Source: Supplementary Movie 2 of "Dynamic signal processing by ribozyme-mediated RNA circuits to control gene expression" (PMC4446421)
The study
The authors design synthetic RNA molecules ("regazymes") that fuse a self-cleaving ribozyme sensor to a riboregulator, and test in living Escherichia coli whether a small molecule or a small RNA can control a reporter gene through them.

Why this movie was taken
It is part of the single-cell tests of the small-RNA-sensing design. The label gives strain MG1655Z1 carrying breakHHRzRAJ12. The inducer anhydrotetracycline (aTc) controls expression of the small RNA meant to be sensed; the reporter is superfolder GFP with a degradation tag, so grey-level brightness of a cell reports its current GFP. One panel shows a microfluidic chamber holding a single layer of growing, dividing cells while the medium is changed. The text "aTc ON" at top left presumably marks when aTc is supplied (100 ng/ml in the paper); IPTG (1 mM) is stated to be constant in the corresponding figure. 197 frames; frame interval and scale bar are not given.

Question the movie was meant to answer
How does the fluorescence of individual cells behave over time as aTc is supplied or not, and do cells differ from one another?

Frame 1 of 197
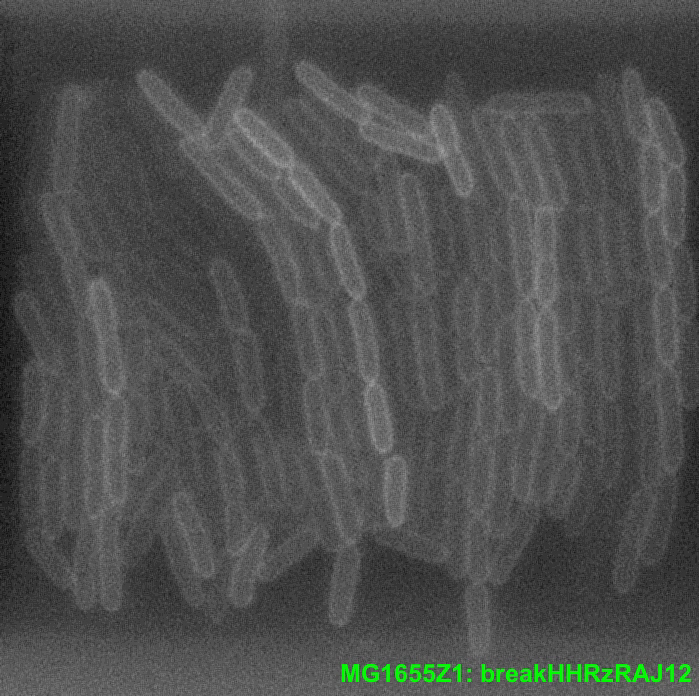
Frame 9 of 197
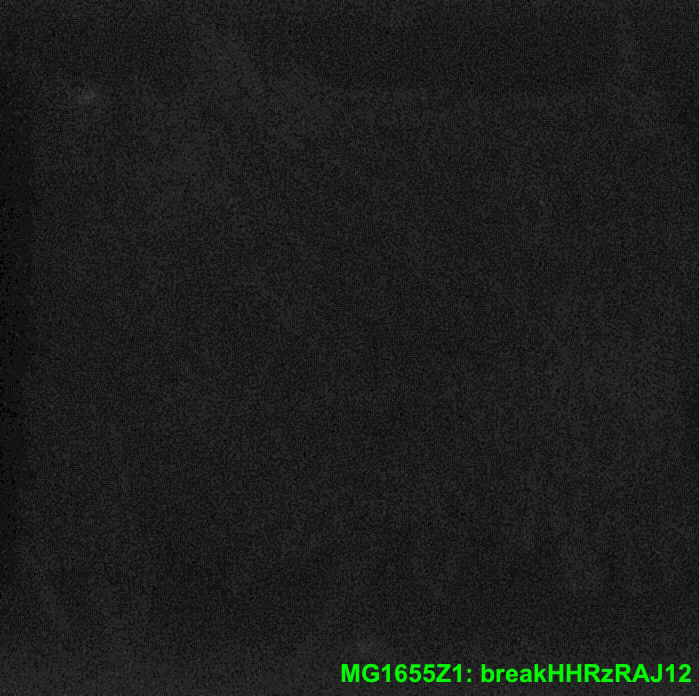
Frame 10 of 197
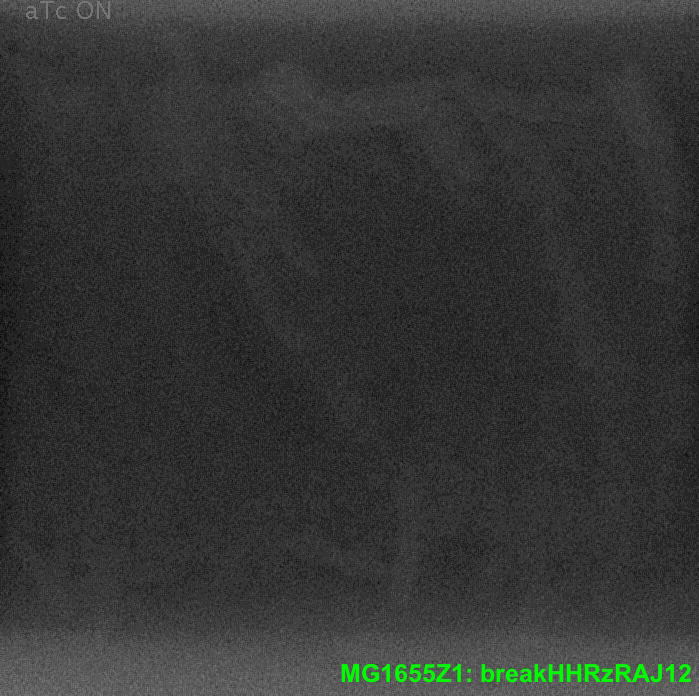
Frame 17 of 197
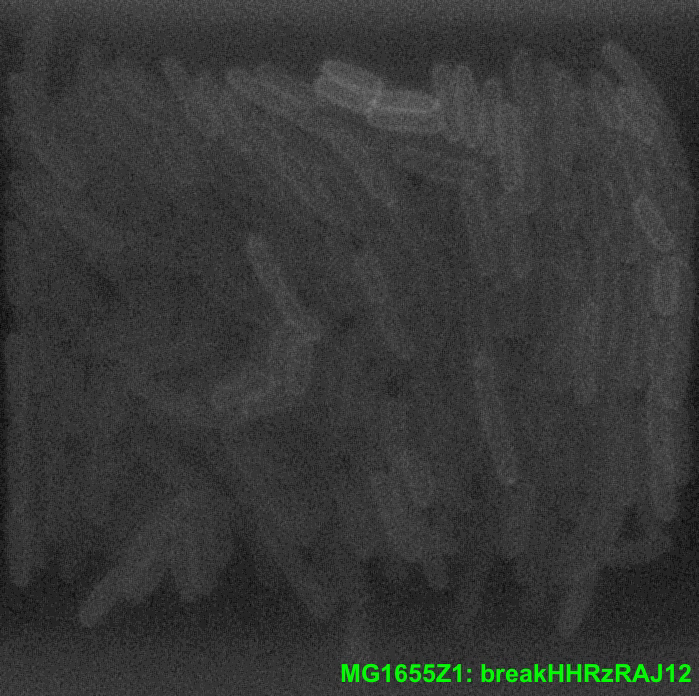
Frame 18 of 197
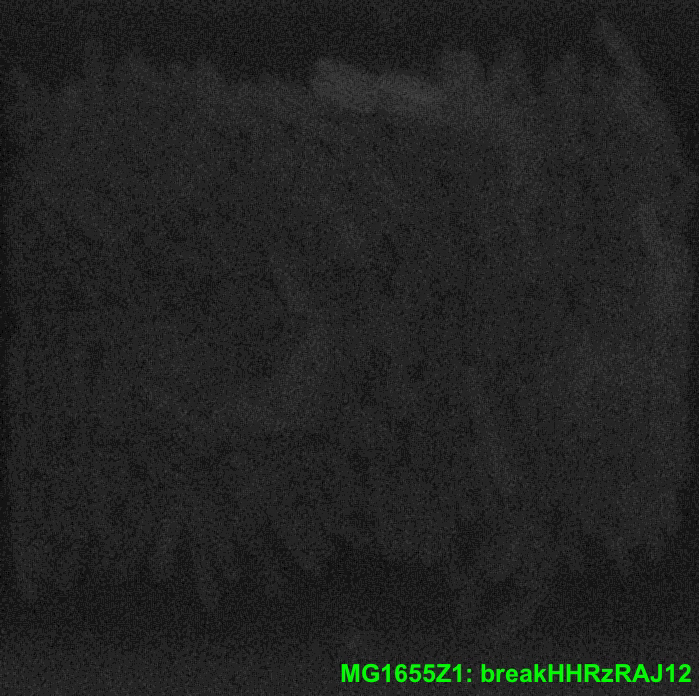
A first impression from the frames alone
Cell signal during aTc sits in the envelope and follows the inducer, so part of the apparent reporter is probably aTc itself. Seen: whenever the medium glows, with the label or in unlabelled frame 1, cells have rims brighter than their cores. When the medium goes dark the rims vanish within a frame or so, leaving filled, dim rods (frame 18). The filament loses its bright edges between frames 74 and 75 without changing width. At each aTc onset (frames 10, 46, 103) the medium lights first while cells are diffuse, and rims appear a few frames later. Known: soluble GFP fills the cytoplasm, and tetracyclines are fluorescent and become more so in membranes [PMC4366164]. Inference: a membrane-associated inducer pool overlaps the GFP readout, so an on/off trace can look like circuit switching without any reporter. It could also report inducer entry and exit in single cells.

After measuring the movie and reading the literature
Glow from inducer medium likely inflates reporter signal
In this one movie, bacterial outlines light up while the medium carrying the gene-switching drug flows past and fade within about two frames of its removal, so part of the light plotted as reporter protein probably comes from that medium, most likely from the drug itself.

The decisive test is missing: there are no GFP-free cells in this medium, so the molecule behind the rims is inferred.

What is seen is a change in where the light sits. When inducer medium enters, cells are diffuse; outlines then brighten, and after washout cells are dim filled rods. A blind search over 25 rods per frame gives rim/core above 1 in 19 of 44 inducer frames, mainly frames 1-2 and the first two labelled pulses. The first reader's 'whenever' is therefore too strong. Yet all 44 lie above 0.83, while 6 of 8 frames just after switch-off lie at or below it; in the other two (frames 3 and 75) rims outlast the medium. One filament separates two signals: its fitted shell falls from 31 to 2.6 in two frames while its interior falls from 34 to 23 and fades slowly.

Focus shifts at medium changes probably add to this. They do not explain the filament, because blurring away its rims widens it to 23-25 pixels and the real one narrowed to 19-20. For the packed layer focus is not excluded.

The first reader did not know that inducer medium also contains sulforhodamine B. The theophylline movie, stated to use the same dye, shows filled cells in 11 of 11 inducer frames (0.57-0.73) and no brightening outside them. Different exposure could weaken this control. Anhydrotetracycline has been seen by its own green fluorescence at B. subtilis membranes, so it is the likeliest source.

The background matters for the readout. In 4 of 4 pulses 42-58% of the rise comes in the first frame; in 3 of 3 washouts 71-78% goes in one frame, more than a 12-minute GFP time allows. The median cell area is dimmer than the nearly cell-free strip in 78 of 103 inducer frames. In the other 25, clustered in the early and middle parts of three pulses, cells outshine it, as real GFP or bound inducer would. Figures 6E and S18 plot the trace as GFP, and no single-cell background correction was found.

Bulk data cut both ways. Aided by both inducers the circuit beats its control, about 13 to 9, and aTc alone adds little; in Supplementary Figure 13b aTc alone doubles the signal, from glow or leaky expression.

So the circuit stands, but the amplitude and speed of this single-cell trace are in doubt. What is new is a likely E. coli case, at inducer dose, of a known property of the drug.

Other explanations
1. FOCUS CHANGE. For: images just after switches look diffuse; the dirt spot fades in ON frames; a blurred onset would also lower rim/core. Against: blurring the f73-74 filament until flat widens it to 23-25 px, the real one narrows to 19-20 px (1 cell). Not excluded for the packed layer. As the whole explanation 0.15.
2. SULFORHODAMINE B leaking into the green channel. For: 0.05% in the inducer medium. Against: no glow or rims in the theophylline movie, though its exposure may differ. As source of rims 0.2; as a large share of the medium glow 0.35.
3. MEDIUM IN GAPS. Against: filament rims brighter than the channel; cell layer starts darker than the strip in 4 of 4 onsets (f10 45 v 58; f46 44 v 59; f103 46 v 58; f159 41 v 57). 0.05.
4. GFP ALONE. For: bright cells stay filled and bright after washout; bulk control; layer above strip in 25 of 103 ON frames. Against: soluble GFP should fill the cell, as in Figure S16; with the paper's 12 min GFP time, about 44-51% should go in one 7-8.5 min frame, not 71-78%. As the only signal 0.05; as part 0.9.

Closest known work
Nearest: PMC7940657 (opened): tetracycline and aTc localised by their own green fluorescence at membranes of B. subtilis, with a warning about aTc as an inducer. Same: compound, colour, membrane. Left as new, if the rims are aTc: E. coli, 100 ng/ml (2 ug/ml in the localisation assay whose dose I saw), smooth outline rather than patches, loss on washout, and overlap with a published GFP trace.
PMC4366164 (opened; cited by the first reader): tetracycline, not aTc, at 100 ug/ml, bulk fluorescence rise; uptake, not location.
PMC9173744 (opened at passages): single-cell antibiotic accumulation in microfluidics, other drugs. PMC7953842 (abstract only): same idea by drug autofluorescence in E. coli.

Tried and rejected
Dirt spot as focus ruler: poor fits in ON frames. Hand-placed profiles: several locked onto borders shared by touching cells, replaced by the blind search, which sees rims and filled rods but still dilutes rims in packed layers and, in f59-71, is weighted by bright filled cells. A slow version stopped after two frames. Withdrawn from the first draft: that rims exceed cores in most ON frames, that the layer is always dimmer late in pulses, and differences between lineages (never tracked). Searches for an aTc artefact in the GFP channel of E. coli found none; titles and abstracts only, so weak evidence.

